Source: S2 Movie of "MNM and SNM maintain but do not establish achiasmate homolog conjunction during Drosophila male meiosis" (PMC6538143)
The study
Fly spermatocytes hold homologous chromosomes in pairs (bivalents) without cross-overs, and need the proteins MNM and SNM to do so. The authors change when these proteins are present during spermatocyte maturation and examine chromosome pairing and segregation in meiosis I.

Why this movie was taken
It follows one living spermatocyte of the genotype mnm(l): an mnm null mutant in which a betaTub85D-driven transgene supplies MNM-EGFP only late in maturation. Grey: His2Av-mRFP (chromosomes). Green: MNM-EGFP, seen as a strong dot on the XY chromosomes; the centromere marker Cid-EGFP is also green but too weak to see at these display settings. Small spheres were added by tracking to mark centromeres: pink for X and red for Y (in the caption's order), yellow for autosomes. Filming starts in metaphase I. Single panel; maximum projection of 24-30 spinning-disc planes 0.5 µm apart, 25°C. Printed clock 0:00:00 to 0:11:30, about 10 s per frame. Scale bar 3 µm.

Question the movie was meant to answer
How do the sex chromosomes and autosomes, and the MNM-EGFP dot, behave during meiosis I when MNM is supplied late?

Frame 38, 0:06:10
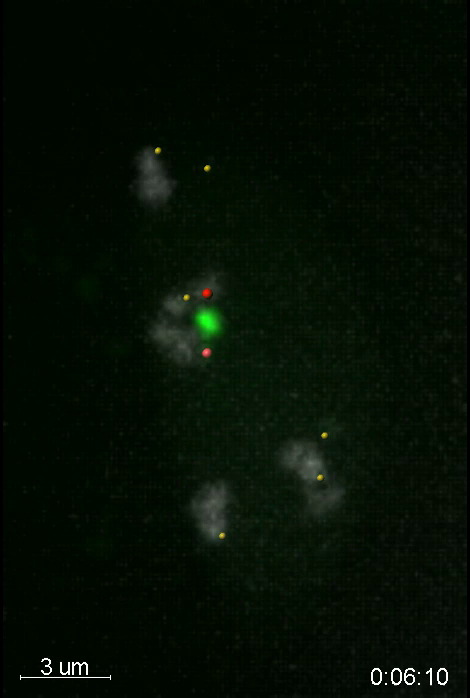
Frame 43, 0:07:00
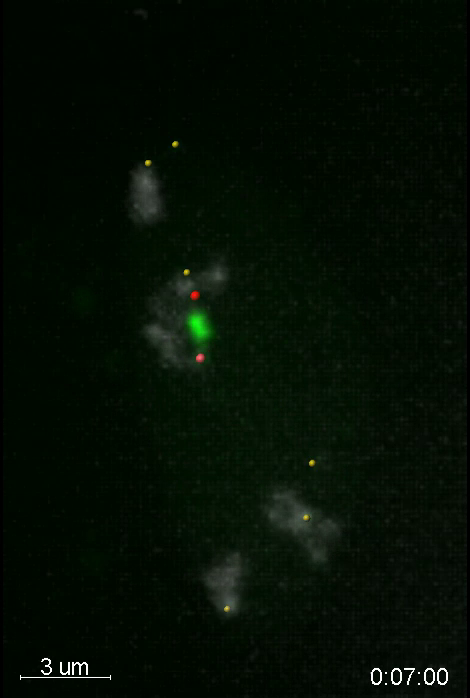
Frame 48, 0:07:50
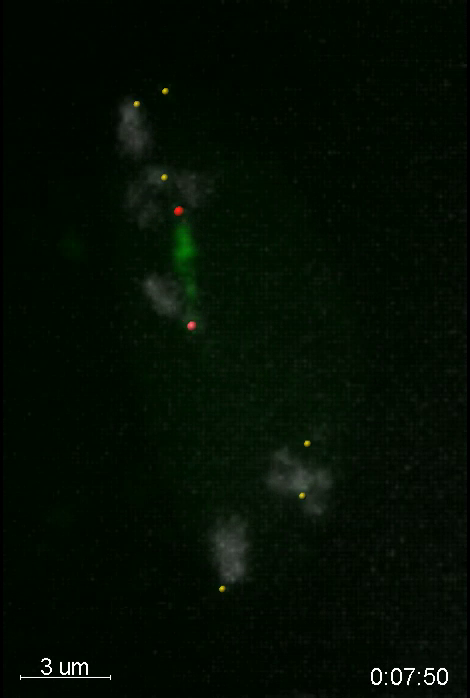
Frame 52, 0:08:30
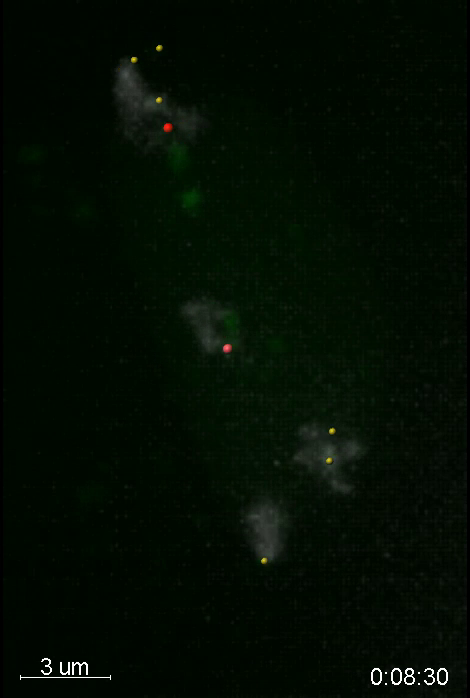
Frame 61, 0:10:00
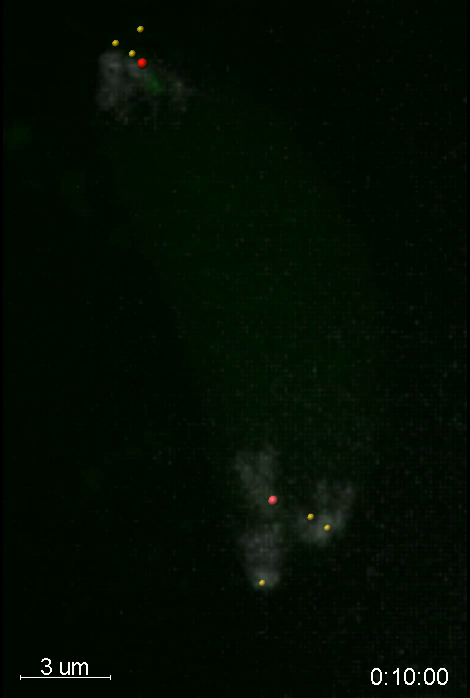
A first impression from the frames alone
An MNM-EGFP patch trails Y at up to about 2.5 µm with little visible histone between, then is reeled in. Seen: after the streak splits, Y carries a near patch about 1 µm behind its centromere and a far patch about 2 µm behind at 8:10, roughly 2.5 µm at 8:30, 1.8 µm at 8:50, and merged near Y by about 9:00-9:10. His2Av signal around the far patch is very weak. X shows only a compact patch beside its chromatin. Inference: a thin, stretched chromatin fibre, plausibly rDNA, may still connect the patch to Y and then recoil. The break would then be closer to X, leaving a longer tether on Y. A late residual X-Y thread dragging the far patch until it lets go is another possibility.

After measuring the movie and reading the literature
Pairing-protein patch trails Y, then snaps back
In one dividing fly sperm precursor, a patch of the protein that glues X to Y falls up to about 2.6 micrometres behind the departing Y, then catches up within about 20 seconds, as if on a stretched link too thin to see.

What cannot be tested comes first: this movie has no DNA or rDNA label, no Z data and no control with normal MNM timing. The motion is measured; the thread is inferred, in one cell.

Fly spermatocytes hold X and Y together with MNM and partner proteins at the rDNA, and this glue is normally lost as the pair splits. In mnm(l) cells overexpressed MNM persists into separation. The source paper reports the dot stretching and the sex chromosomes lagging, and Fig 4G shows the streak in this very cell. The next minute is not shown.

The reader's observation holds for the one separation filmed here. After the streak splits, X carries one compact patch and Y two, in line. The near patch stays about 1 µm from the Y centromere marker. The far patch lags by 2.0 to 2.6 µm, is at 1.85 µm at 8:50, and at 9:00 one patch remains at 1.07 µm. Under five choices of reference frame it takes steps of at most 0.57 µm per 10 s before 8:40 and then two of 0.88-1.23 µm, far above the scatter of autosome markers, 0.05-0.11 µm. A complete standstill before the jump is not secure.

Several measurements limit the reading. Green flux falls by a third at the supposed merger, so fusion is likely but unproven; the peak does brighten. The green link between the patches is gone just before fast return, and histone in the gap is at background in three of four frames. Weak histone at the far patch is above controls in only two of four. The black level is clipped, so a thin fibre could be hidden.

The best account, about 60%, is a stretched link to Y, plausibly pairing-region chromatin, that retracts. A protein-only strand is the main rival. X speeds up after 8:40 in all five frames, which suggests release of a last X-Y contact, but no thread to X is seen and Y does not speed up.

S1 Movie has a fainter second patch behind one unmarked sex chromosome, closing from 1.4 to 0.8 µm over about 50 s, without a fast step. The snap is thus seen in 1 of 2 movies.

Nearest work I opened: UNO remnants moving with X and Y, XY bridges without separase, and yeast arms that stretch and recoil. What remains new is one lag-and-return event at the X-Y pairing protein, under MNM overexpression. It deserves a live rDNA label, wild-type controls and more cells.

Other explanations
1. Protein-only strand or aggregate of overexpressed MNM, about 22%. For: no histone in the gap. Against: green link already gone before fast return.
2. Patch or fragment moved poleward independently, e.g. by microtubules, about 8%. For: speed and direction alone cannot exclude it. Against: it ends at the near patch of Y.
3. Free MNM dot meeting Y, about 5%. For: mnm(l) cells have non-chromosomal dots and weaker ones appear here. Against: origin in the streak, alignment, brightness.
4. Fading of the far patch with chance brightening of the near one, about 5%. For: merged flux is no more than the far patch alone. Against: intermediate position at 8:50; near flux would have to double from 5,000 to 10,300 in 10 s.
Projection tilt may alter lengths; Z is not available to test this.

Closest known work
Nearest: PMC6538143 (source, passages read) for the biology: stretching and lag of the same dot. PMC7529252 (passages read): UNO-EGFP dot splits into two remnants that vanish while moving with the sex chromosomes; non-cleavable UNO dots on autosomes stretch transiently. New here: in one cell, a second patch behind Y that lags, then returns fast.
PMC2938479 (passages read): yeast chromosome arms stretch and recoil in early anaphase from residual cohesion; same kind of behaviour, but sister chromatids, mitosis, condensin shown.
PMC4847790 (passages read): stretched XY bridges after separase depletion; a fine homolog bridge retracts at meiosis II onset.
PMC4188515 (passages read): chromosome stretching in fly anaphase at misplaced heterochromatin.
PMC9612826, PMC9767379, PMC5957430 (passages read): dot loss and segregation; no recoil in what I read.
PMC10435969, PMC7405647, PMC2615114 (search abstracts only): tethers in crane-fly spermatocytes; threads in fly oocytes.

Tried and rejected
Thread from far patch to X: not convincingly detected, display clipped. Drift and choice of reference frame: slow-then-fast survives in 5 of 5, complete standstill does not. Repeated frames: none. Proof of fusion by conserved flux: failed, flux fell by a third. Y-longer-than-X rule: cannot be tested in S1, where X and Y are unmarked. X speed-up as proof of a last link: only suggestive. Searches found no report of this event, though titles and abstracts only are searched.

